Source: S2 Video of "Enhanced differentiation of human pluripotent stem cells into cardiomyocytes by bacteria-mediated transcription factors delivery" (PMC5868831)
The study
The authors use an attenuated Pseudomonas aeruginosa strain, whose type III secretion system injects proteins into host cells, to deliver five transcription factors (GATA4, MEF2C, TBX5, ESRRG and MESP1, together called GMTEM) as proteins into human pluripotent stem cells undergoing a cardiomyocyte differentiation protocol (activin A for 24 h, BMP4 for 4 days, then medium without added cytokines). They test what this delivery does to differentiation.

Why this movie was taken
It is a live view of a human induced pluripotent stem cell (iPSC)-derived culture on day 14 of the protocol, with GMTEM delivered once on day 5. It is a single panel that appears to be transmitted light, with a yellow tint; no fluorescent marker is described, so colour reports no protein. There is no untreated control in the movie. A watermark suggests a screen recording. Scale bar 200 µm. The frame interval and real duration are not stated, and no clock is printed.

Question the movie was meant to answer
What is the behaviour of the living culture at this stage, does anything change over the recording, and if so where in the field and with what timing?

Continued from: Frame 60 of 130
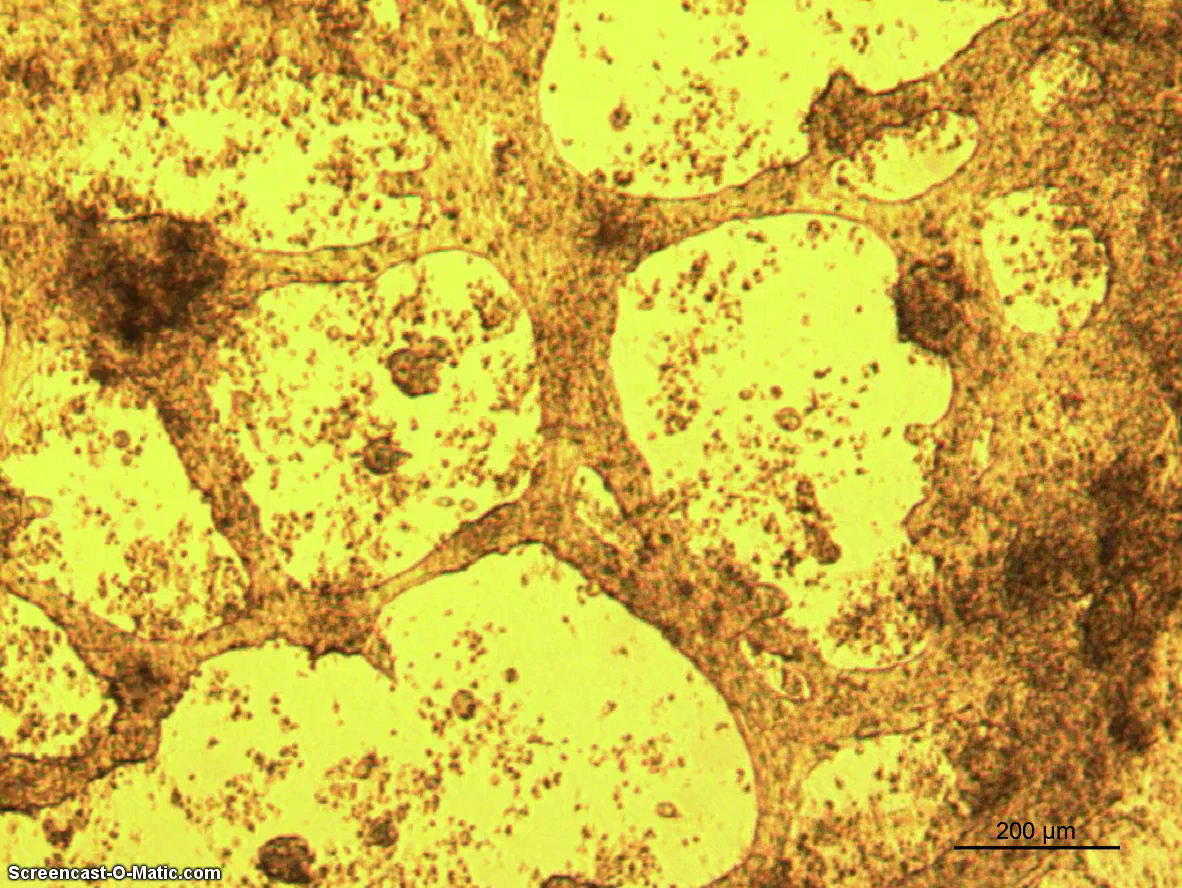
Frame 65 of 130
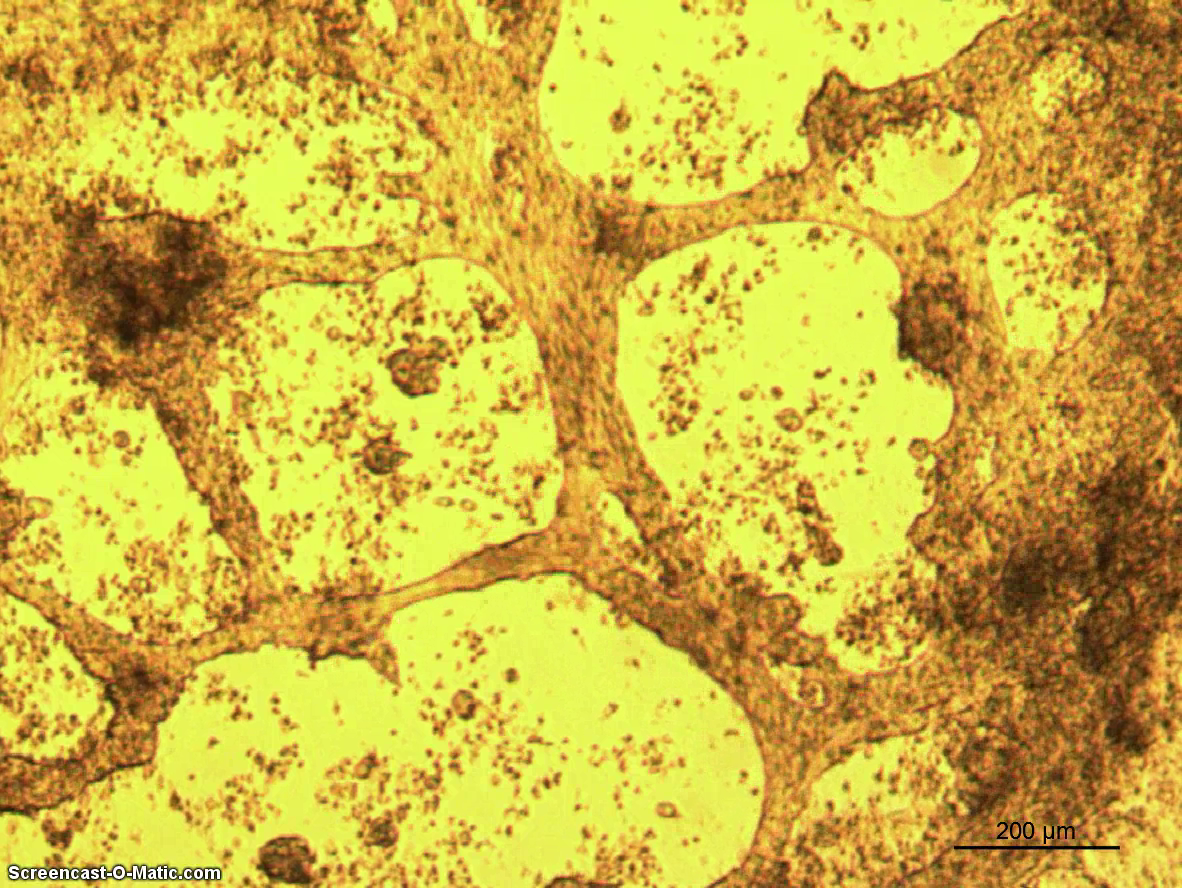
The tissue contracts a third time, to nearly the same final position as before. It is still near its recoiled extreme through frame 62, begins to yield at frame 63, then the central junction jerks right and down, about 45 µm in all, while loose clumps stay put. The travel is longer than in the second beat mainly because the pull starts before the tissue has drifted back to its earlier pause position; it does not show a stronger contraction. The diagonal strand and junction smear in frame 64, which fits rapid shortening and fast calcium-triggered cross-bridge cycling.

Gaps in the diagonal strand narrow and move toward the lower-right sheet, whose dense core hardly shifts. Shortening is therefore probably greatest at the sheet's near margin. The upper bridges and small mound are drawn down mainly one frame later, fitting either passive pull or spreading excitation; uneven screen-recording updates could exaggerate that delay. The far-left mound barely moves.

A third abrupt pull firmly supports spontaneous cardiomyocyte-like beating. It came about 20 frames after the second, not the 30 I projected, so the interval varies, perhaps reflecting unstable pacemaking, unless the recording's frame timing is uneven.

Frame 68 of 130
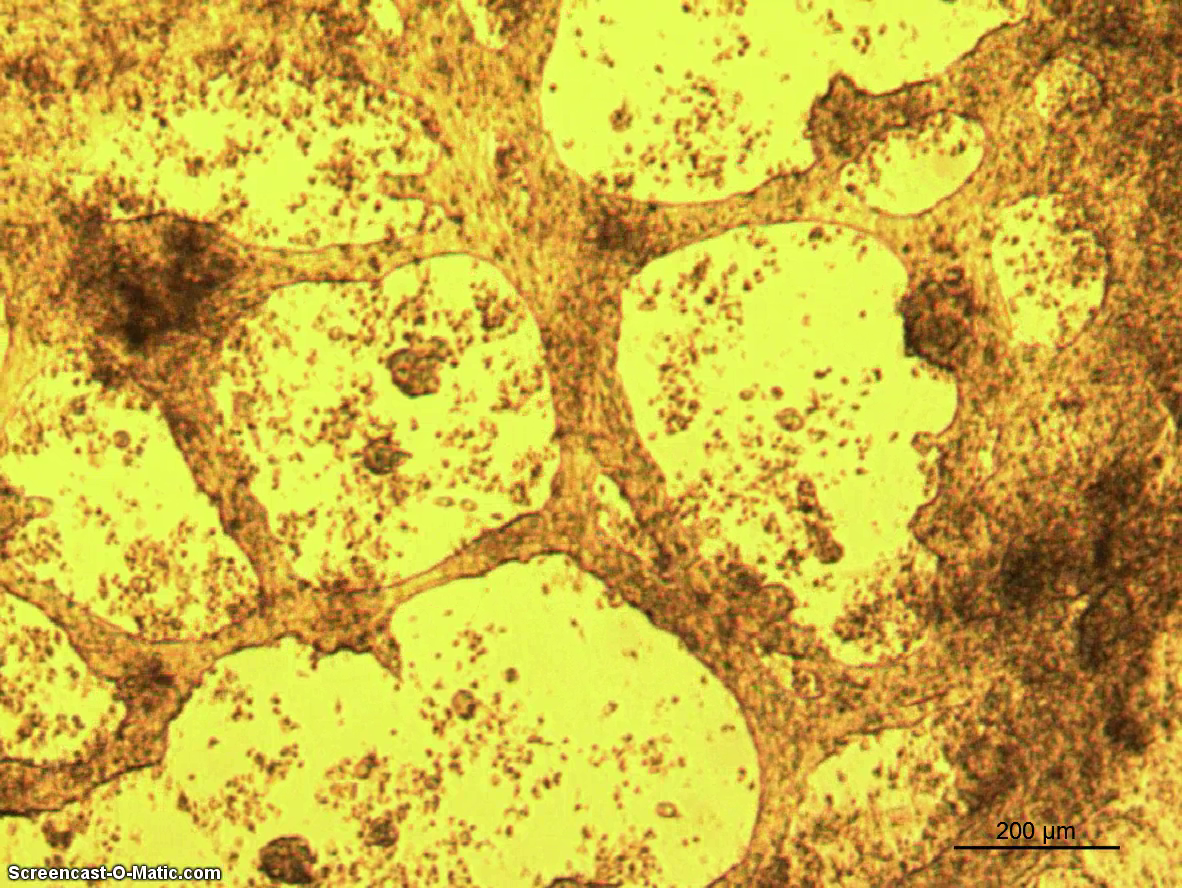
The tissue passes from its third pull into release, but different regions do so out of step. The central junction travels about 23 µm back, mostly upward and mainly by frame 67, undoing roughly 40 percent of its shift; the strand above shortens and loses its streaking as stretch is relieved. The lower-left strands instead move about 16 µm, and the far-left mound about 8 µm, rightward toward the junction, while loose clumps stay put.

The band between junction and lower-left strands is thus shortening from both ends. The pull had first stretched it by about 20 µm, and it now loses most of that stretch without becoming shorter than before the beat, so elastic recoil is enough to explain it. The late movement of its left end could be viscoelastic drag, or excitation spreading through gap junctions to cells that contract later; this frame does not separate them.

The lower-right sheet has not clearly spread yet: the pocket's lower lip rises about 10 µm and the small mound, drawn down until frame 66, rises only about 5 µm overall, so some tension probably persists there.

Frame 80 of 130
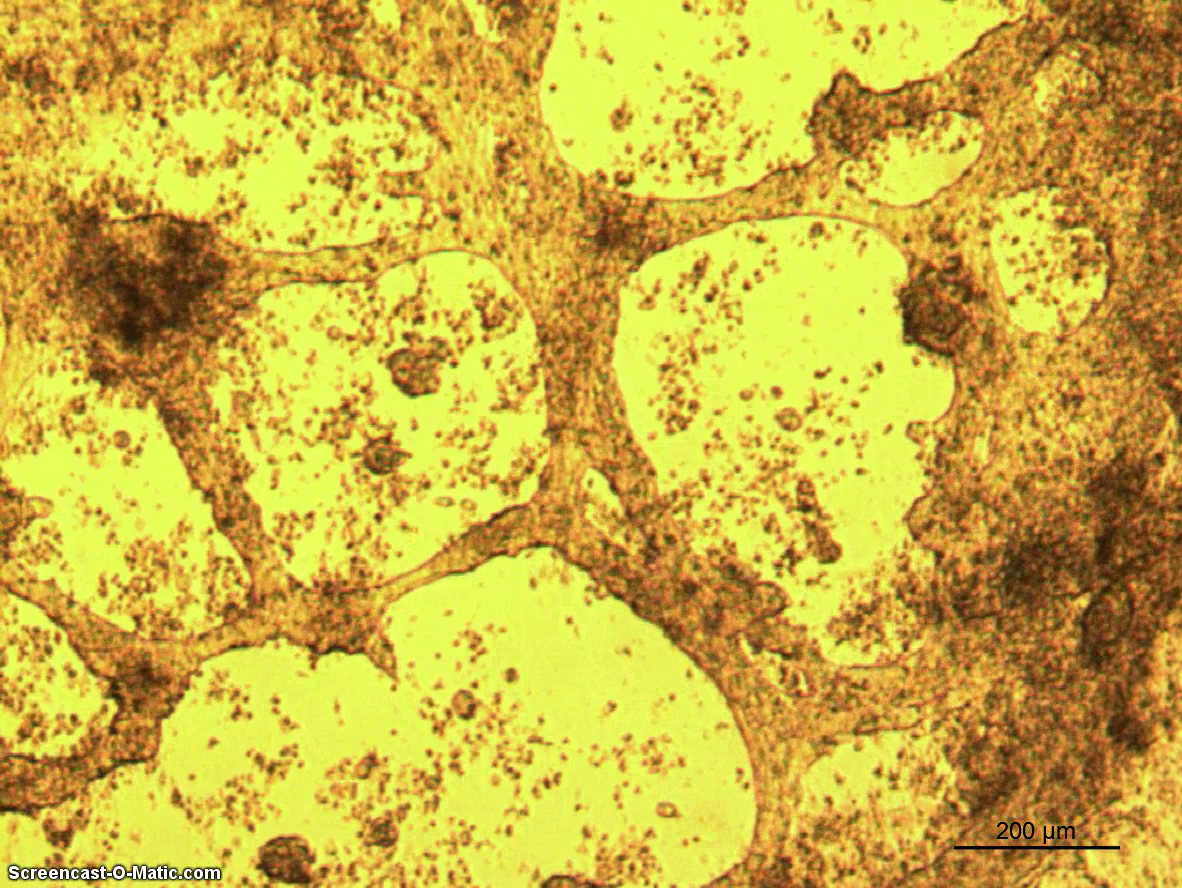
The tissue completes the release from its third pull in two stages. The lower-left strands and far-left mound slip back first, about 11 and 5 µm leftward and mostly by frame 72, while the central junction settles by only a few micrometres. Movement then almost stops until about frame 74, when a second step begins; it brings the junction's return for the interval to roughly 15-20 µm, left and slightly up. Loose clumps stay put.

In that late step the lower-right sheet spreads: its small mound rises about 15 µm, fastest around frames 77-79, the protruding edge moves into the opening, and the pocket's lower lip drops slightly at the end. As after the second beat, cells there probably lose tension last, perhaps through slower calcium removal, so two-stage relaxation looks like a recurring feature.

The band between the junction and the lower-left strands keeps roughly the length it had at frame 68 and mainly shifts leftward. It shows no contraction of its own to undo, which favours elastic recoil and drag there. No fourth pull has appeared yet.

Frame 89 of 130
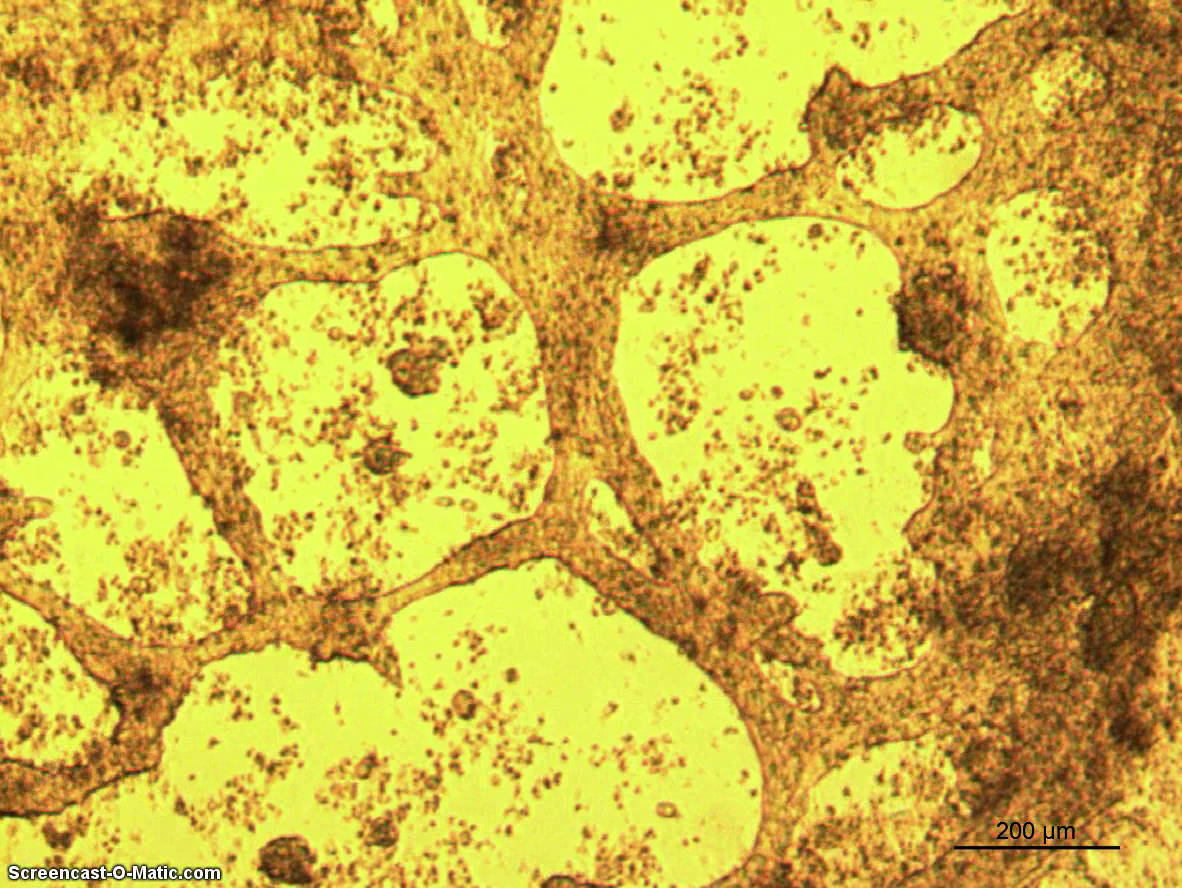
The tissue finishes its recoil, then drifts slowly without a fourth pull. Through frames 81-82 the central junction moves about 10 µm farther left, widening the slit beside it. From about frame 84 it reverses and travels some 20 µm right and down, nearly stopping by frame 89; the lower-left strands turn back later, after frame 86, while loose clumps and the far-left mound stay put.

The lower-right sheet moves with this drift. Its small mound, the protruding edge and the pocket's lower lip all sink by 10-15 µm, and gaps throughout the sheet are larger by frame 89, so sheet shortening cannot explain it. More likely, tissue above and left is giving up residual tension, or stretched strands are rebalancing.

This drift comes about 20 frames after the third pull, much as the drift by frame 37 followed the first. That supports a late mechanical phase tied to each contraction, perhaps cut short after the second beat because the third arrived early. A pause and another abrupt pull should follow if the cycle continues.

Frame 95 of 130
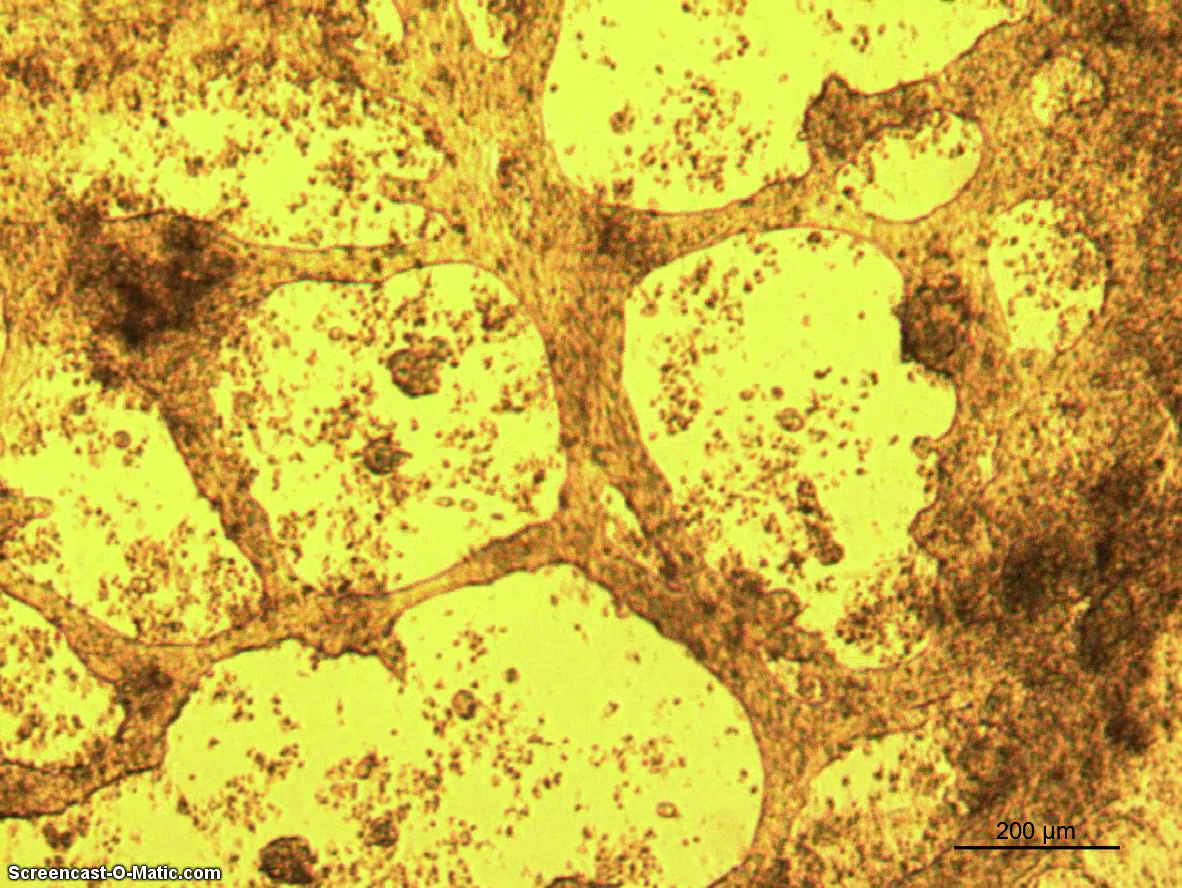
The tissue contracts a fourth time, after the drift and pause that preceded the first two beats. It is nearly still through frame 92, then the central junction jerks about 20 µm right and down by frame 93 and reaches 27 µm at frame 94, while loose clumps stay put. The adjacent slit narrows and the strand above becomes more streaked, consistent with calcium-triggered shortening toward the lower-right sheet.

Tissue farther away follows later. The upper bridges and small mound descend 10-15 µm, mainly in frames 94-95, and the lower-left strands move about 15 µm toward the junction, mostly in frame 95. By then the junction has already risen some 13 µm and the strand above it has lost some stretch. The repeated lag suggests sequential activation, possibly through gap junctions, but viscoelastic delay remains possible.

Onset comes about 30 frames after the third pull, matching the first interval and making the 20-frame one look like an early beat. The peak position is almost the same as in the earlier beats, so neither the longer nor the shorter wait visibly changed how far the tissue was drawn in; similar numbers of cells were probably recruited each time.

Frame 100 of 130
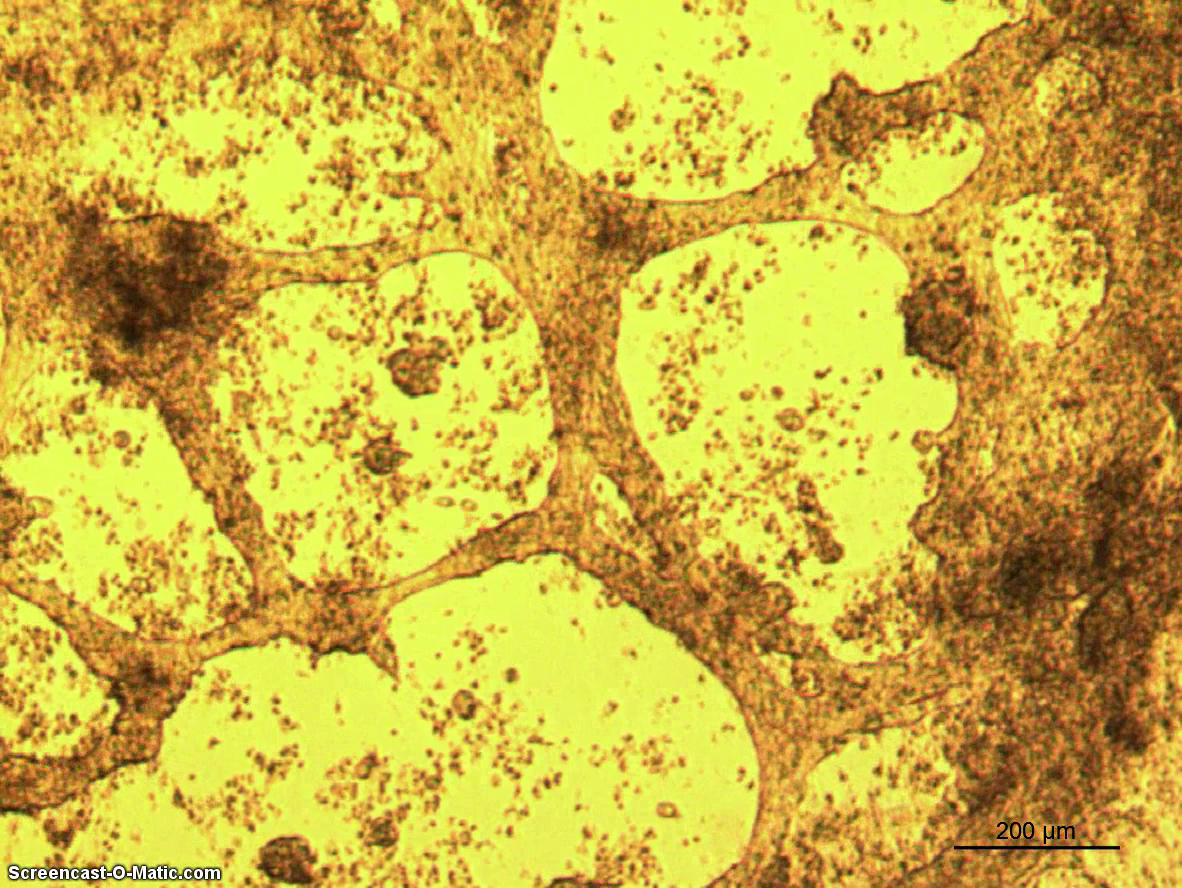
The tissue relaxes from its fourth pull, quickly at first and then almost stopping, as expected when cytosolic calcium falls, cross-bridges detach and stretched strands recoil. The central junction returns about 15-20 µm: the upward part is largely complete by frame 96, the leftward part by frame 97, and only slight creep follows. The slit beside it stays open and the strand above loses some of its streaking, while loose clumps stay put. The upper bridges rise by a similar amount over the same frames, so any lag they showed at onset is not obvious in release.

The lower-left strands slip about 13 µm left, slightly after the junction, and the far-left mound moves a few micrometres farther right until frame 96 before slipping back about 5 µm. The band between junction and lower-left strands is carried without clear relengthening, which again favours elastic drag over its own contraction.

The lower-right sheet has not spread: the pocket's lower lip rises slightly, as in the early release of the second and third beats. Its cells probably still hold tension, so a later outward step would confirm the two-stage relaxation.

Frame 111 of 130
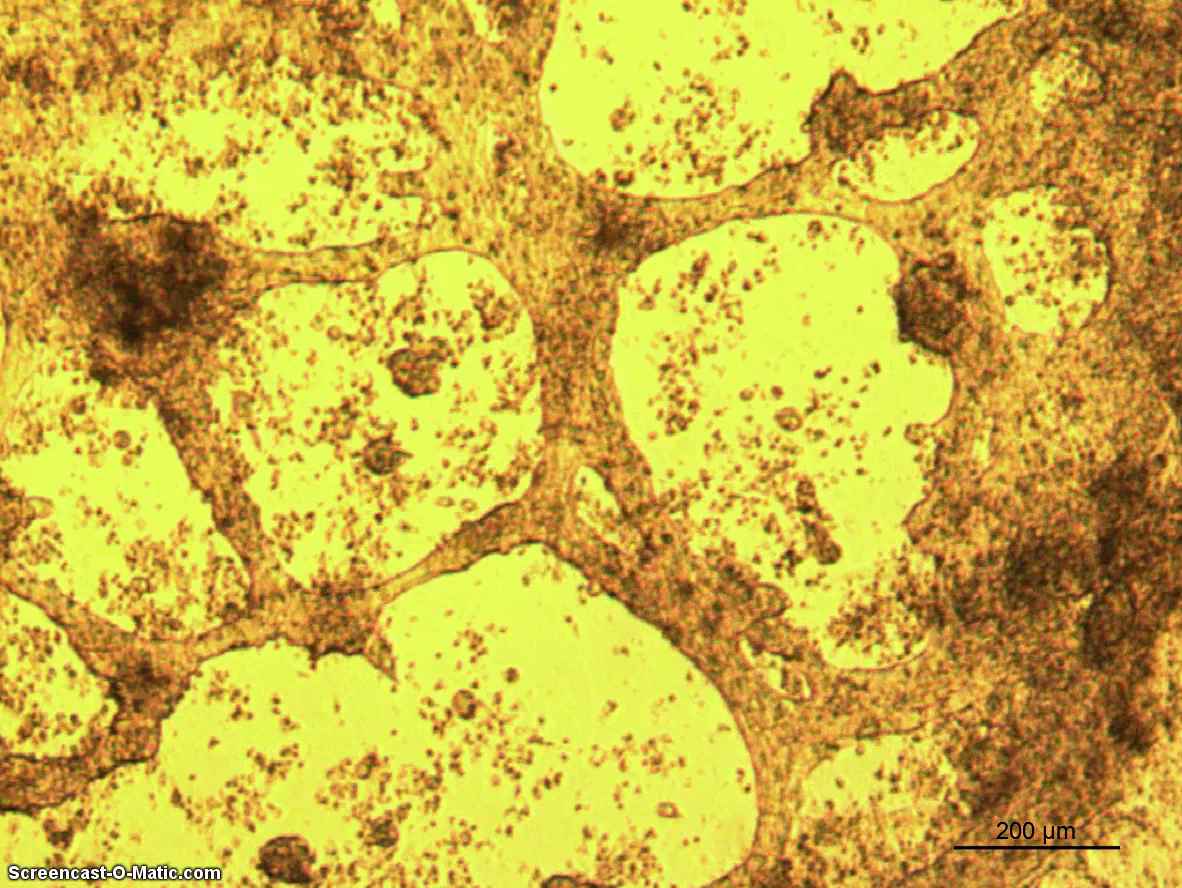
The tissue completes its second stage of relaxation, the delayed spread I predicted at frame 100. It holds nearly still through frame 103. The small mound, the protruding edge and the tissue between them then rise or move outward, fastest at frames 105-107, and gaps in the lower-right sheet open. The central junction recoils with them, about 15-20 µm left and up by frame 111. The pocket's lower lip starts to drop only around frames 107-109, by 5-10 µm in all. Loose clumps and the far-left mound stay put.

The upper side of the sheet thus gives way first and the pocket's lower margin follows, in the opposite direction. Cells in this sheet probably release residual tension late, perhaps through slower calcium removal, with the stretched strands following elastically. A weak pull from tissue above could also lift the mound first, so it remains possible.

The spread begins about 11 frames after onset, much as after the earlier beats although the intervals between them differed. Late relaxation is therefore probably timed by its own contraction. Downward drift should come next, then a pull near frame 123 if the 30-frame interval repeats.

